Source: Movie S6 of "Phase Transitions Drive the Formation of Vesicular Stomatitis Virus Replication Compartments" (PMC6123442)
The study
VSV makes its RNA in cytoplasmic inclusions that have no surrounding membrane. The authors use live imaging, photobleaching, blocking of viral protein synthesis and expression of viral proteins from plasmids to ask what physical state these inclusions have and which viral components they need.

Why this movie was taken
It belongs to the plasmid experiments, done without VSV infection. A Vero cell (monkey kidney line) was transfected with cDNAs for three VSV proteins: nucleocapsid protein N, phosphoprotein P tagged with eGFP, and the large polymerase protein L. The methods describe T7-driven plasmids in cells first infected with a helper vaccinia virus. Green is eGFP-P; N and L are not labelled. The caption does not say whether L is wild type or the catalytically inactive mutant also used in the paper. It is a 3D time-lapse shown as a single view; the printed clock runs from 0 to 32 min over 65 frames, 30 s apart. There is an axis marker but no scale bar.

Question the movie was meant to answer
When these three viral proteins are expressed together, how is eGFP-P distributed in the cell, and how do any structures it marks behave over time?

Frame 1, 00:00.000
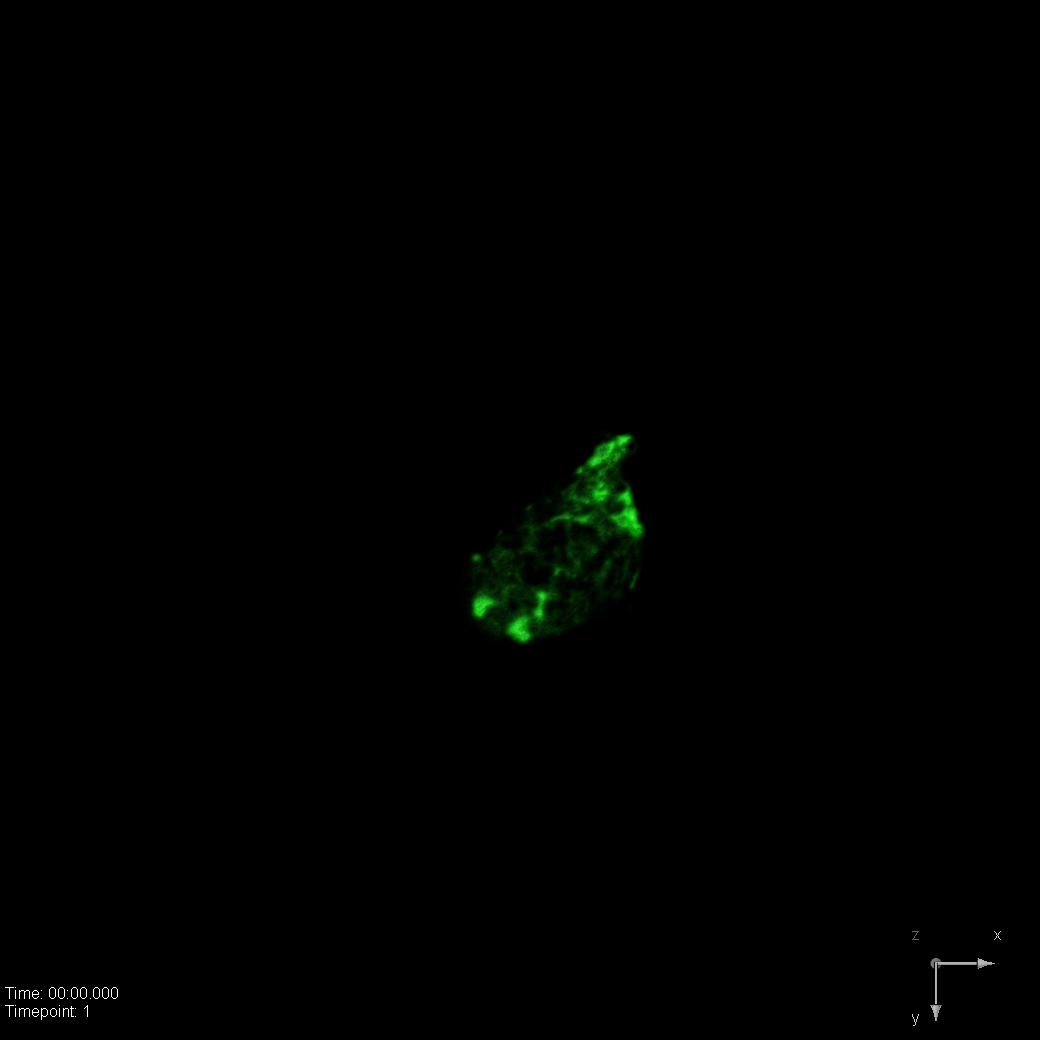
Three VSV proteins made from plasmids, with no VSV infection, are being tested for their ability to build inclusions resembling viral replication compartments. In infection N coats the viral RNA, L copies it, and P links them: it holds L on the N-RNA template and keeps newly made N soluble until it is loaded onto RNA. These multivalent contacts are thought to help condense the proteins into membraneless compartments. Outline alone is a poor test of physical state: inclusions in infected cells vary in size and shape [PMC2891829] yet become round when microtubules are removed [PMC8230417]. Recovery after deformation, fusion and splitting are more telling.

At the start, eGFP-P is already concentrated unevenly in this one Vero cell. It forms dense, angular patches at and just inside the cell's edge, one of them dumbbell-shaped, a bright strip along the tapering extension, and a fainter mesh through the body. P made alone from a plasmid spreads through the cell [PMC2891829], so the dense patches probably reflect its contacts with N and L, and the mesh may be P not recruited to them. The dark gaps are probably organelles, vacuoles or the nucleus excluding P, and vaccinia factories could add to them. A single time point cannot show whether the patches are fluid, and unlabelled N and L cannot be placed in them.

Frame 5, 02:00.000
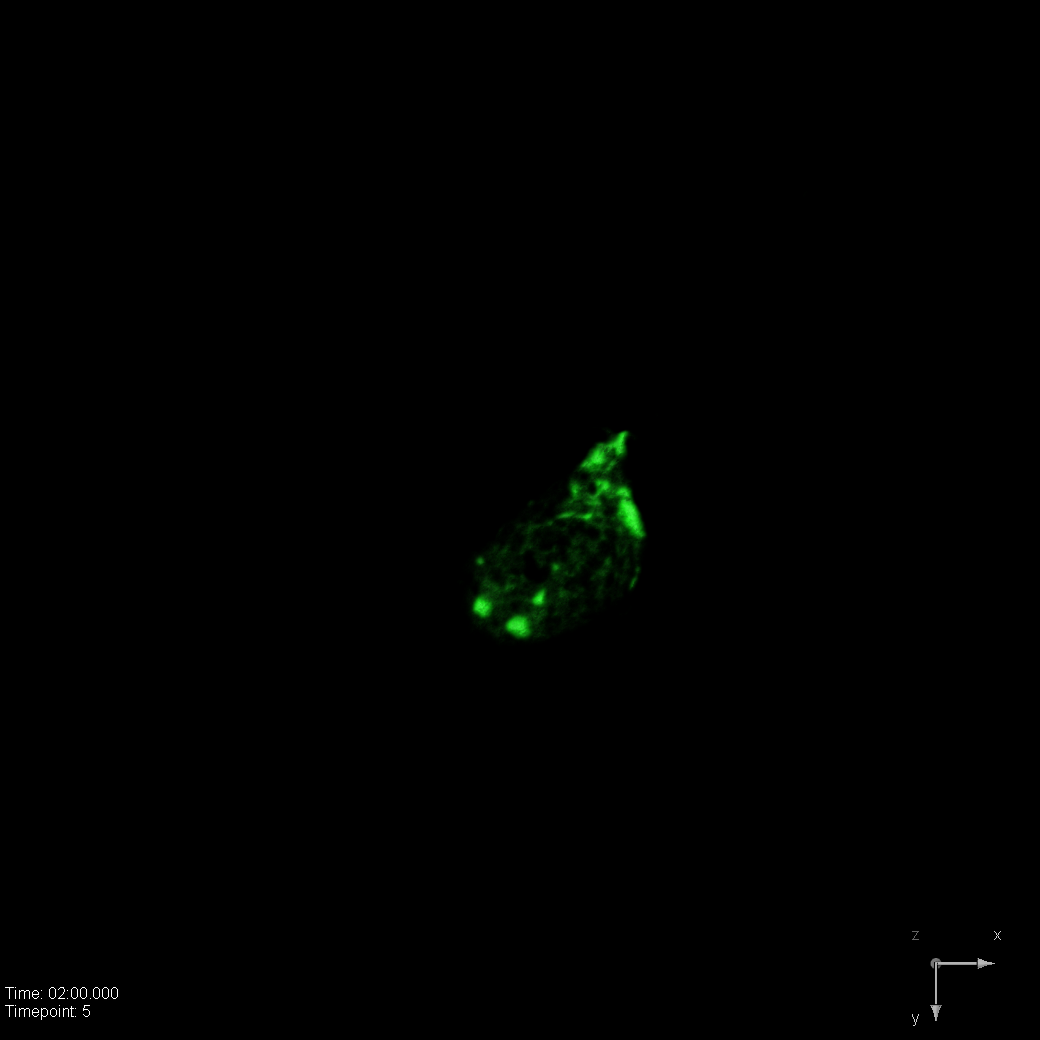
The dense P-rich bodies behave as deformable material within two minutes, which favours a viscous liquid over a rigid aggregate. The dumbbell draws in: its lower lobe shrinks, the neck shortens, and by 02:00 one compact, still pointed body remains near the position of the upper lobe. Over the same period the two angular patches at the cell's blunt end lose their corners and become more rounded. Surface tension, arising from N-P-L contacts, would probably pull them in this way. Tilting in this single view of a 3D volume or pushing by neighbouring organelles could mimic part of it, but three bodies compacting together makes that less likely as the whole explanation.

The patch at the base of the extension instead fills in and becomes a smooth, elongated body flattened along the cell edge, so the cortex or membrane may be holding its shape. The fainter mesh shifts in detail but persists, so not all of the eGFP-P is gathering into drops.

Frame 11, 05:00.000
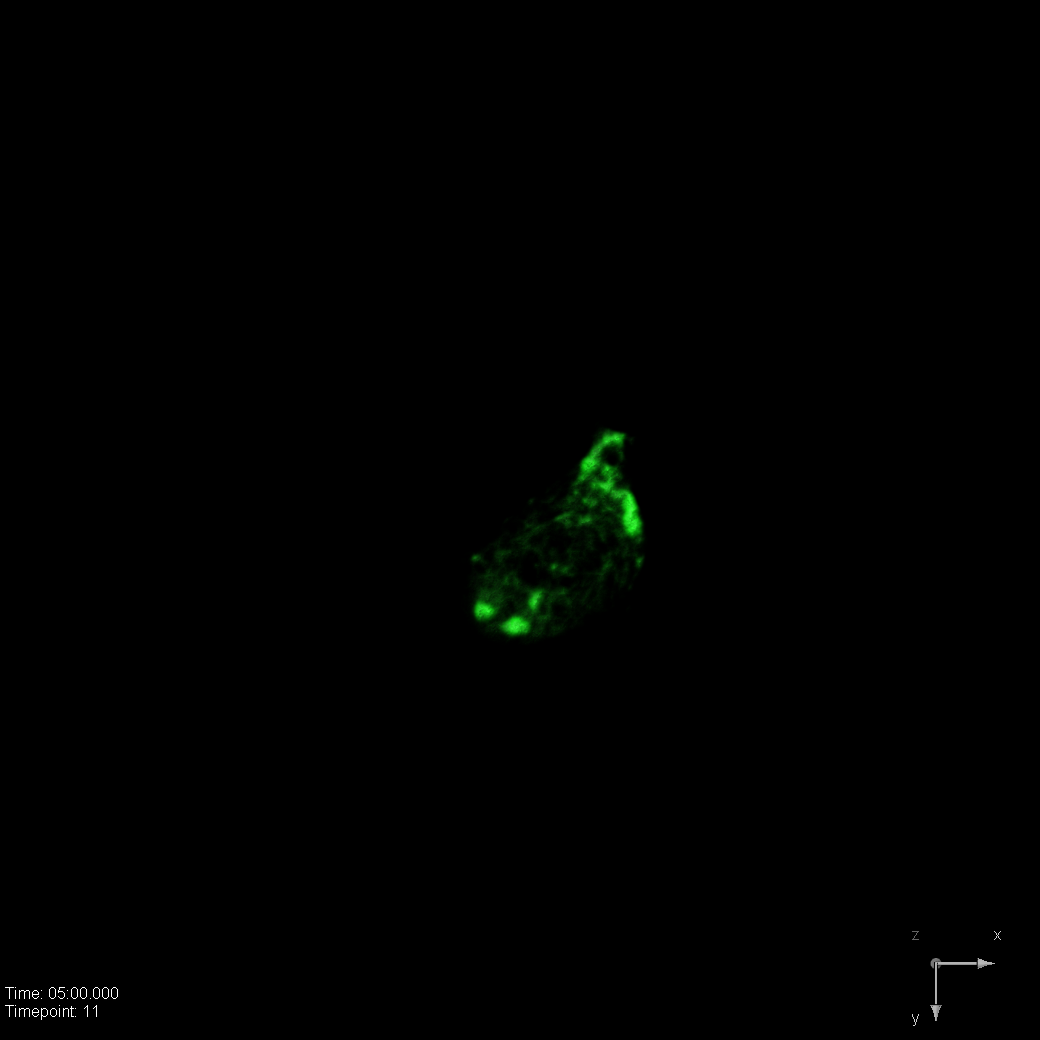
The P-rich bodies keep deforming but do not settle into spheres, so forces from the surrounding cytoplasm seem to be shaping them at least as much as their own surface tension. The compact remnant of the dumbbell stretches into a thin rod by about 03:30, looks dimmer, perhaps because material has spread or tilted out of view, and has shortened again by 05:00. The two bodies at the blunt end stay separate and become angular again. Squeezing by organelles is one possible force; pulling along microtubules is another, since VSV inclusions in infected cells become round when microtubules are removed [PMC8230417]. A deformable gel or a liquid under such forces would both fit.

In the extension, a dark gap opens within the eGFP-P near the tip by about 03:00, closes at 04:00, and a round one is bordered by P at 05:00, probably a vacuole or other organelle that excludes P and pushes it aside. The patch along the cell edge grows lumpier but stays flattened there. The mesh over the cell body is already about a third dimmer than at the start while the dense bodies keep their brightness, and no clear fusion occurs.

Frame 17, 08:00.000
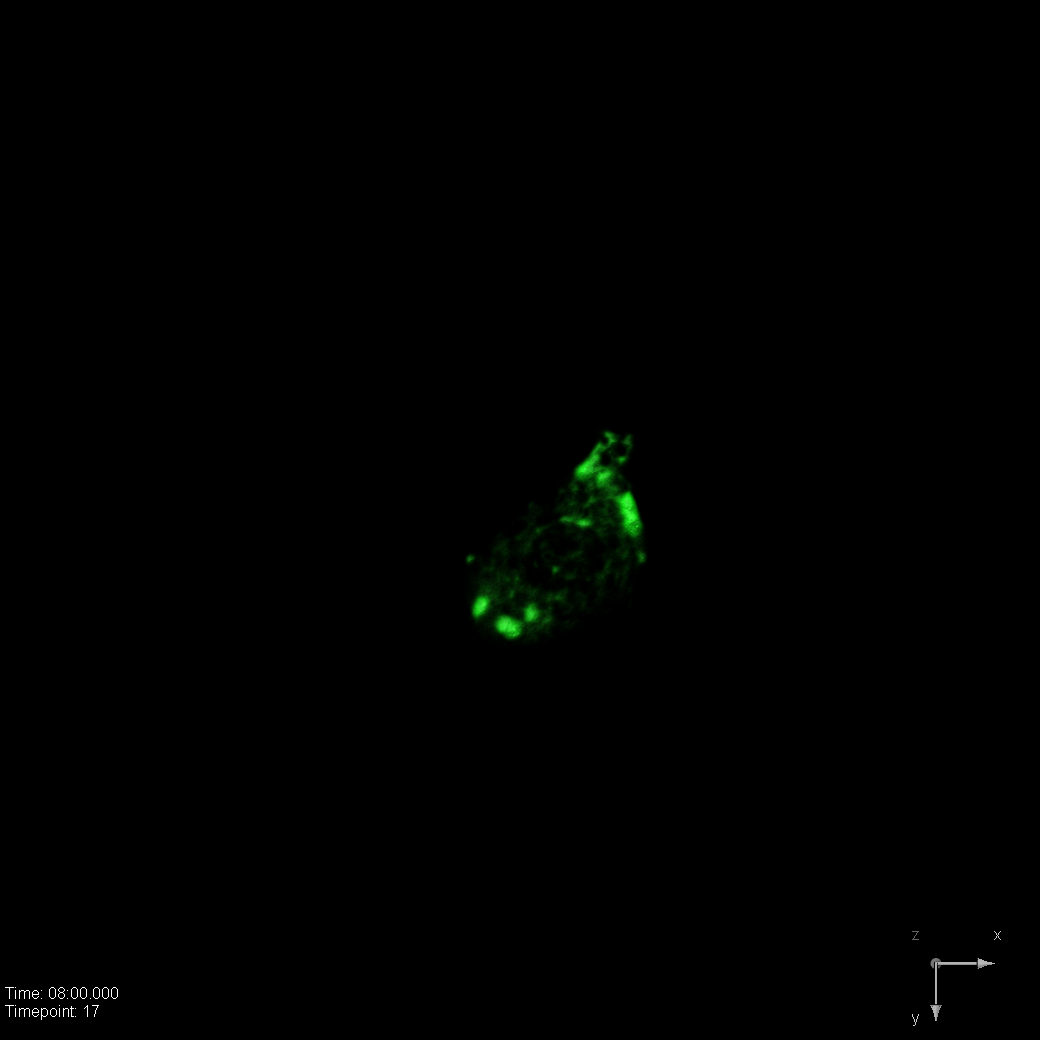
The P-rich bodies keep being stretched and then drawing back together, which suggests cohesive, soft material under changing local forces. The larger body at the blunt end becomes two-lobed by about 06:30, shows a dimmer centre at 07:00, then closes into a compact, lumpy oval. A vesicle pressing into it could produce that sequence, as could rotation in this single view. The dumbbell remnant is thin and bent around 07:00 but compact by 08:00, so its earlier thinning was not steady dispersal. Such recovery fits surface tension or the elastic recoil of a gel. These two bodies lie close together yet do not merge, so fusion remains undemonstrated.

Meanwhile the mesh over the centre of the cell body has fallen to about half its starting brightness, although the dense bodies have not dimmed. Uniform bleaching should have dimmed both, so mesh P is probably being recruited, lost or moved in depth. A large, rounded dark region, possibly the nucleus, stands out more clearly beneath the P-rich strand that has bordered it since the start.

In the extension, P around the dark space opens into forked strands while denser material remains at its base, and by 08:00 the strands nearly enclose a gap again. The patch along the cell edge stays flattened, still apparently constrained there.

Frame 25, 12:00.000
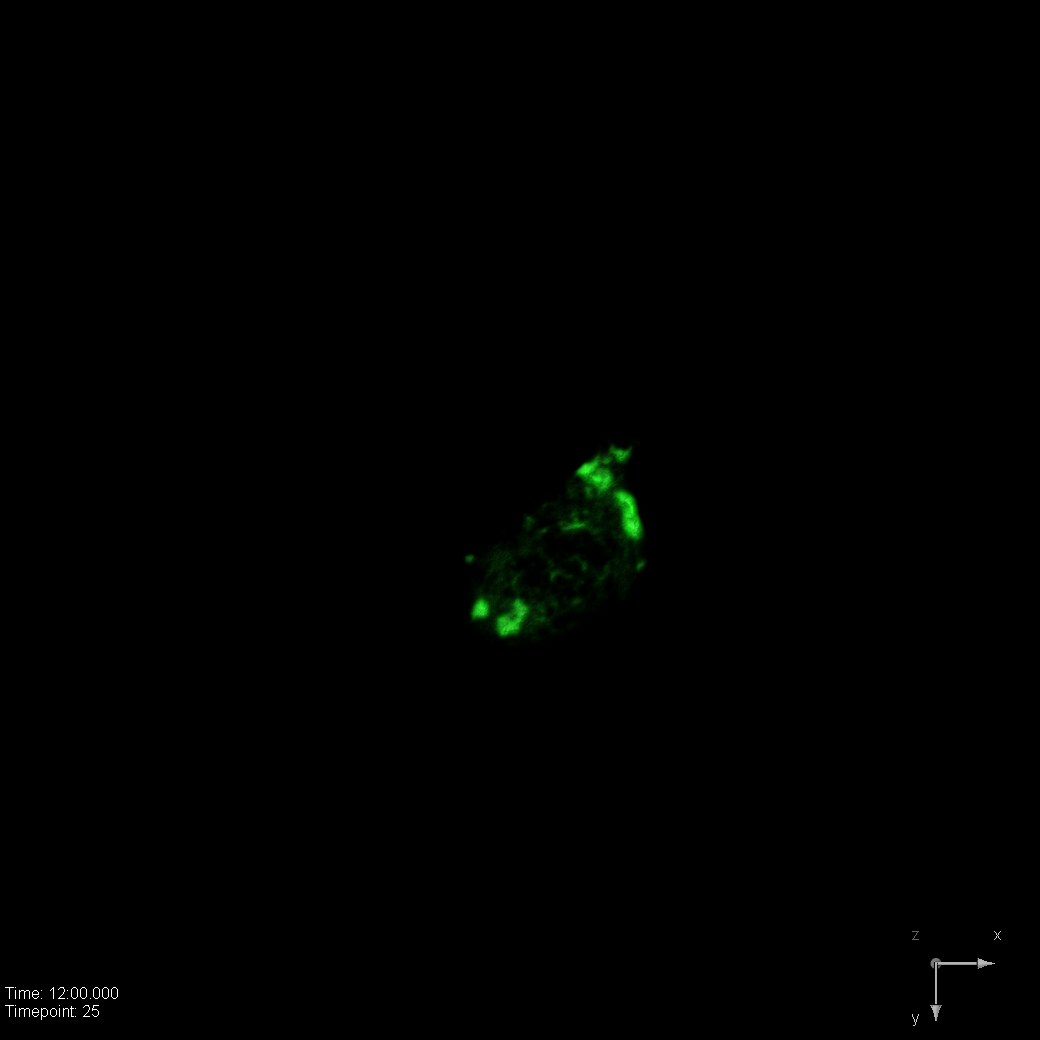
The P-rich material at the blunt end now gives its first plausible sign of joining. The larger body stretches into a curved strip at 08:30, sends up a pointed projection at 09:00, then gathers and reaches toward the smaller body on its inner side. Only a narrow gap separates them at 10:00; it widens a little at 10:30, a bridge spans it by 11:30, and by 12:00 they form one continuous, notched body. Cohesive N-P-L contacts could hold such a bridge, but the join has not rounded up. It may therefore be slow coalescence of a viscous material, sticking without mixing, or overlap in depth in this single view. The outermost body also bends into an arc at 08:30 and is compact again within about a minute and a half, supporting soft, cohesive behaviour.

In the extension, the forked strands shorten and eGFP-P gathers in a clump at the base, probably because the tip retracts or the organelles there move. The flattened edge patch and the strand bordering the large dark region persist, apparently held by their surroundings.

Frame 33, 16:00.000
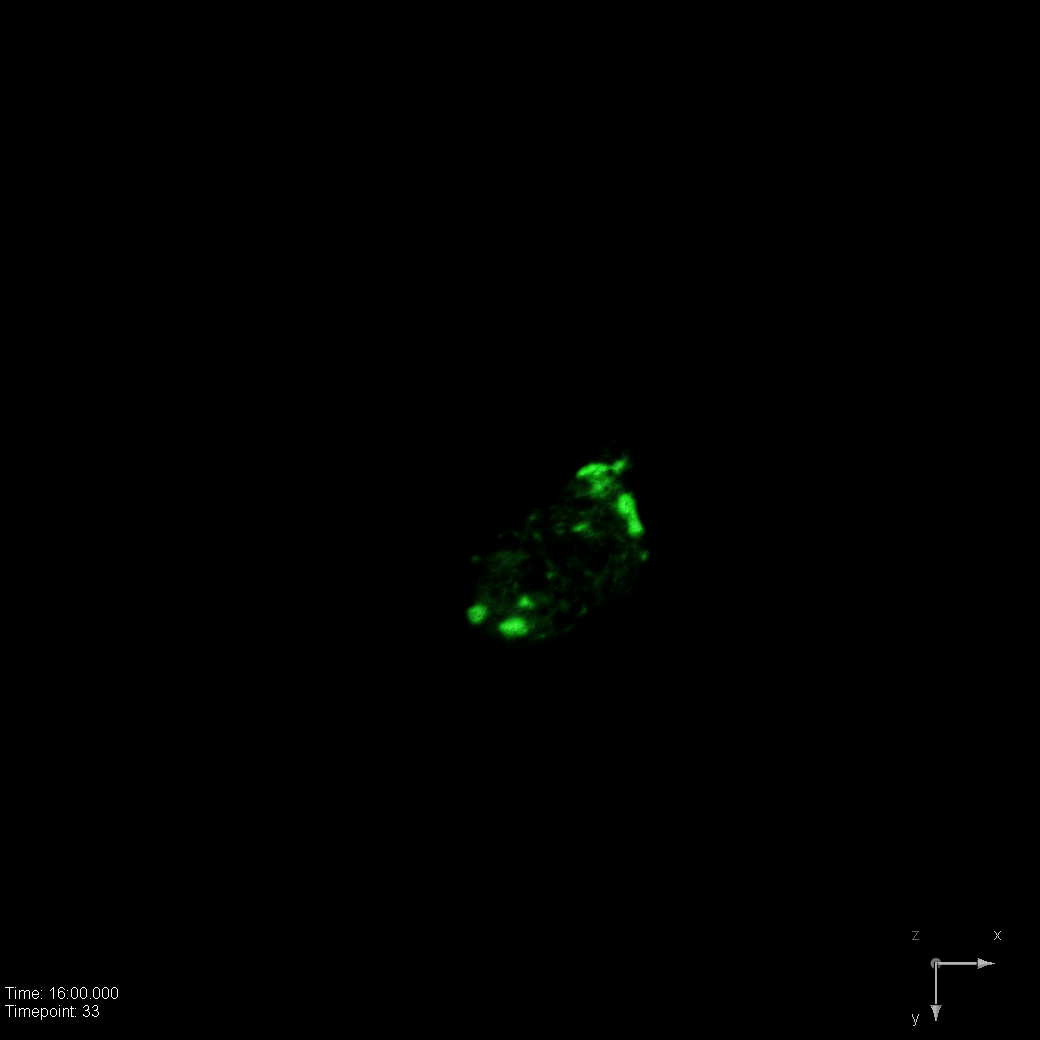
The joined P-rich body at the blunt end divides again, about two minutes after its bridge formed. A dark gap opens beside the bridge at 12:30, probably a vesicle or organelle wedged in; the bridge becomes a neck at 13:00-13:30, and by 14:00 it has parted, leaving the larger body with a pointed end that is drawn in later. The lobes nearly touch again at 14:30, yet end apart at 16:00 as a small inner spot and a smooth oval. Necking, parting and recoil fit soft material pulled apart by local forces. Parting does not argue against a liquid, because VSV inclusions in infected cells often fuse and split; overlap in depth could still have mimicked the join. The outermost body stretches until 13:30 and is nearly round by 16:00, so it recovers its shape on its own over minutes.

The edge patch develops a waist but stays whole and flattened. In the extension, the dense eGFP-P draws nearer the cell body and spreads into a band. A faint P-outlined tip stays beyond it, so P is withdrawing farther than the extension itself. The strand bordering the dark region shortens to a fragment, and the mesh is more broken and still dim, which argues against a fixed scaffold.

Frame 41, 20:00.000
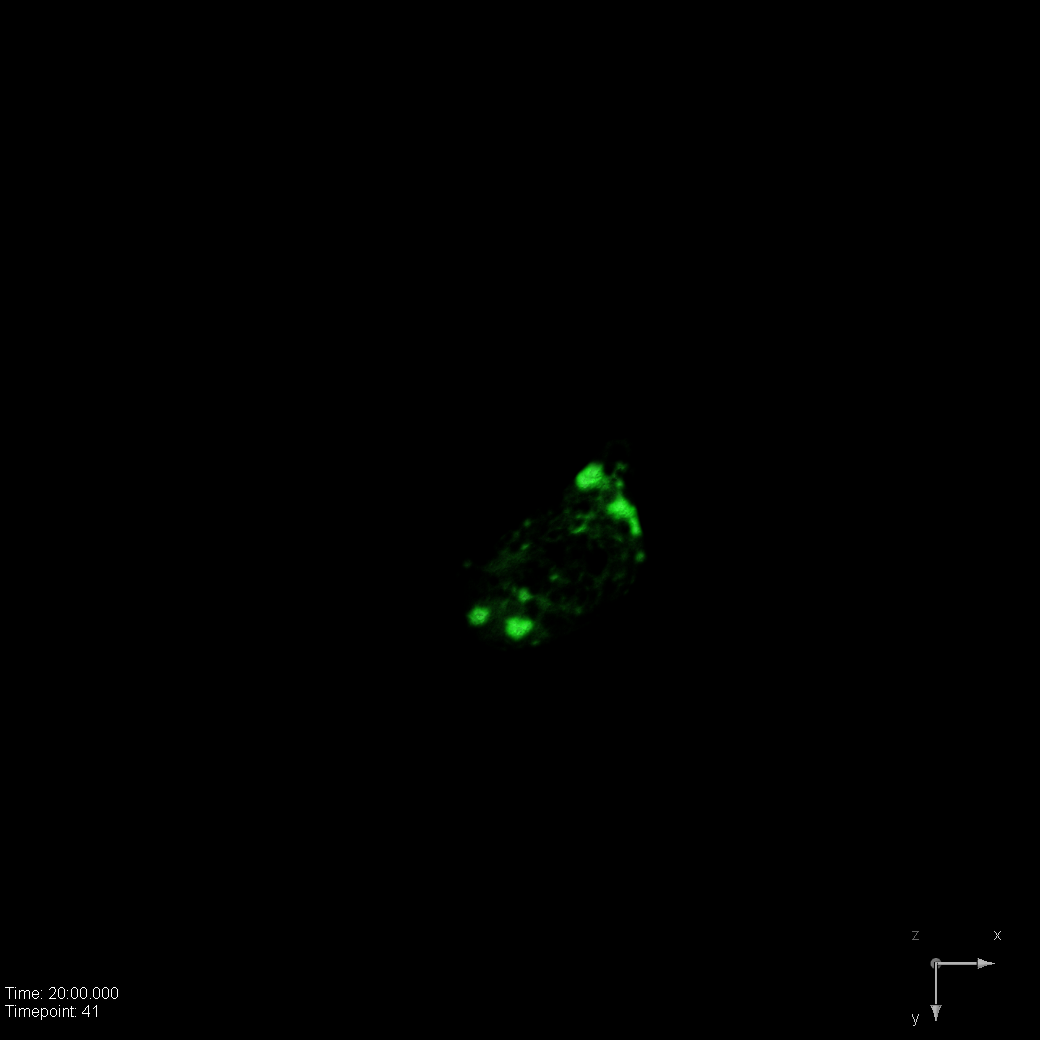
The P-rich material in the extension now condenses into one compact body, the clearest gathering so far. The band spread across the extension at 16:00 draws together by about 18:00 and is a smooth oval at 20:00, leaving only thin, beaded strands toward the tip. Cohesive N-P-L contacts and surface tension could do this once local squeezing eases, although contraction of the extension could also push the material together.

The edge patch redistributes too: by 18:00 most of its eGFP-P sits in a broad head nearest the extension, trailing a thin tail along the cell edge. Material that flows within one body is not rigidly fixed, so my earlier picture of a patch held flat by the edge now applies mainly to the tail.

At the blunt end, the larger body bends and becomes lumpy, then compacts by 20:00. The inner spot comes close around 19:30 but stays distinct, so stable fusion is still not shown. The fainter mesh persists around the dark spaces.

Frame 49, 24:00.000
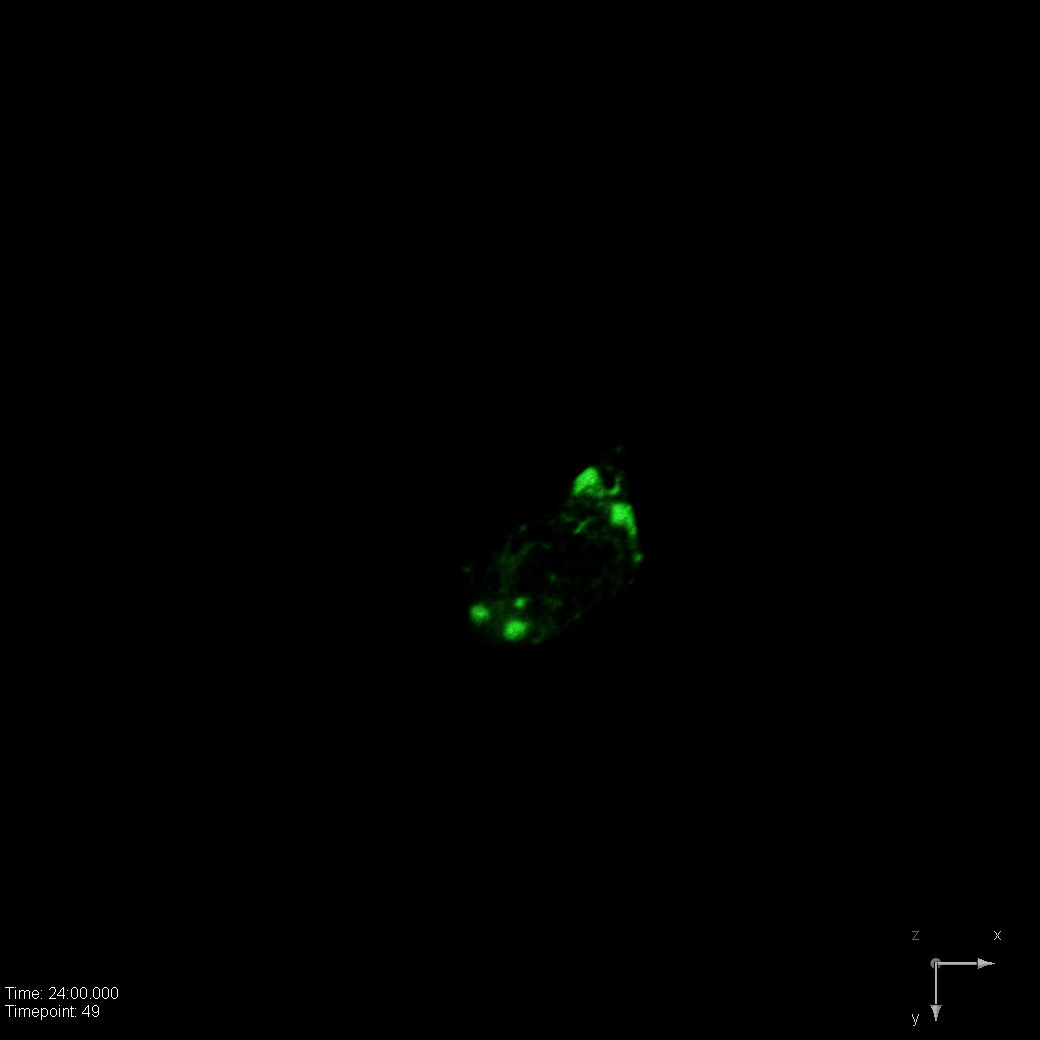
Movement slows across the whole cell while the P-rich bodies at the blunt end pass through their roundest phase so far. The larger one loses its lumps and is almost round by 22:00, grows a short point at 23:00, and is a compact oval at 24:00. The outermost body stays nearly round, and the inner spot remains a small, discrete dot. All three keep their places without merging. Rounding as agitation falls is what cohesive, slowly relaxing material should do. Why the cell quietens is not shown: less active transport, light damage or stiffening of the material are all possible.

At the extension, surroundings still dominate shape: the smooth oval of 20:00 becomes a wedge, with a curved P-rich strand looping around a dark gap beside it, probably a vesicle or vacuole. The gathering there was therefore not a lasting relaxation into a drop. The edge patch keeps a blocky head and a thinning tail.

The mesh around the large dark region dims further, and the dense blunt-end bodies now also become smaller and slightly dimmer. Mesh P is therefore not visibly building them up at this stage; bleaching or loss of P from the cell is the simpler reading.

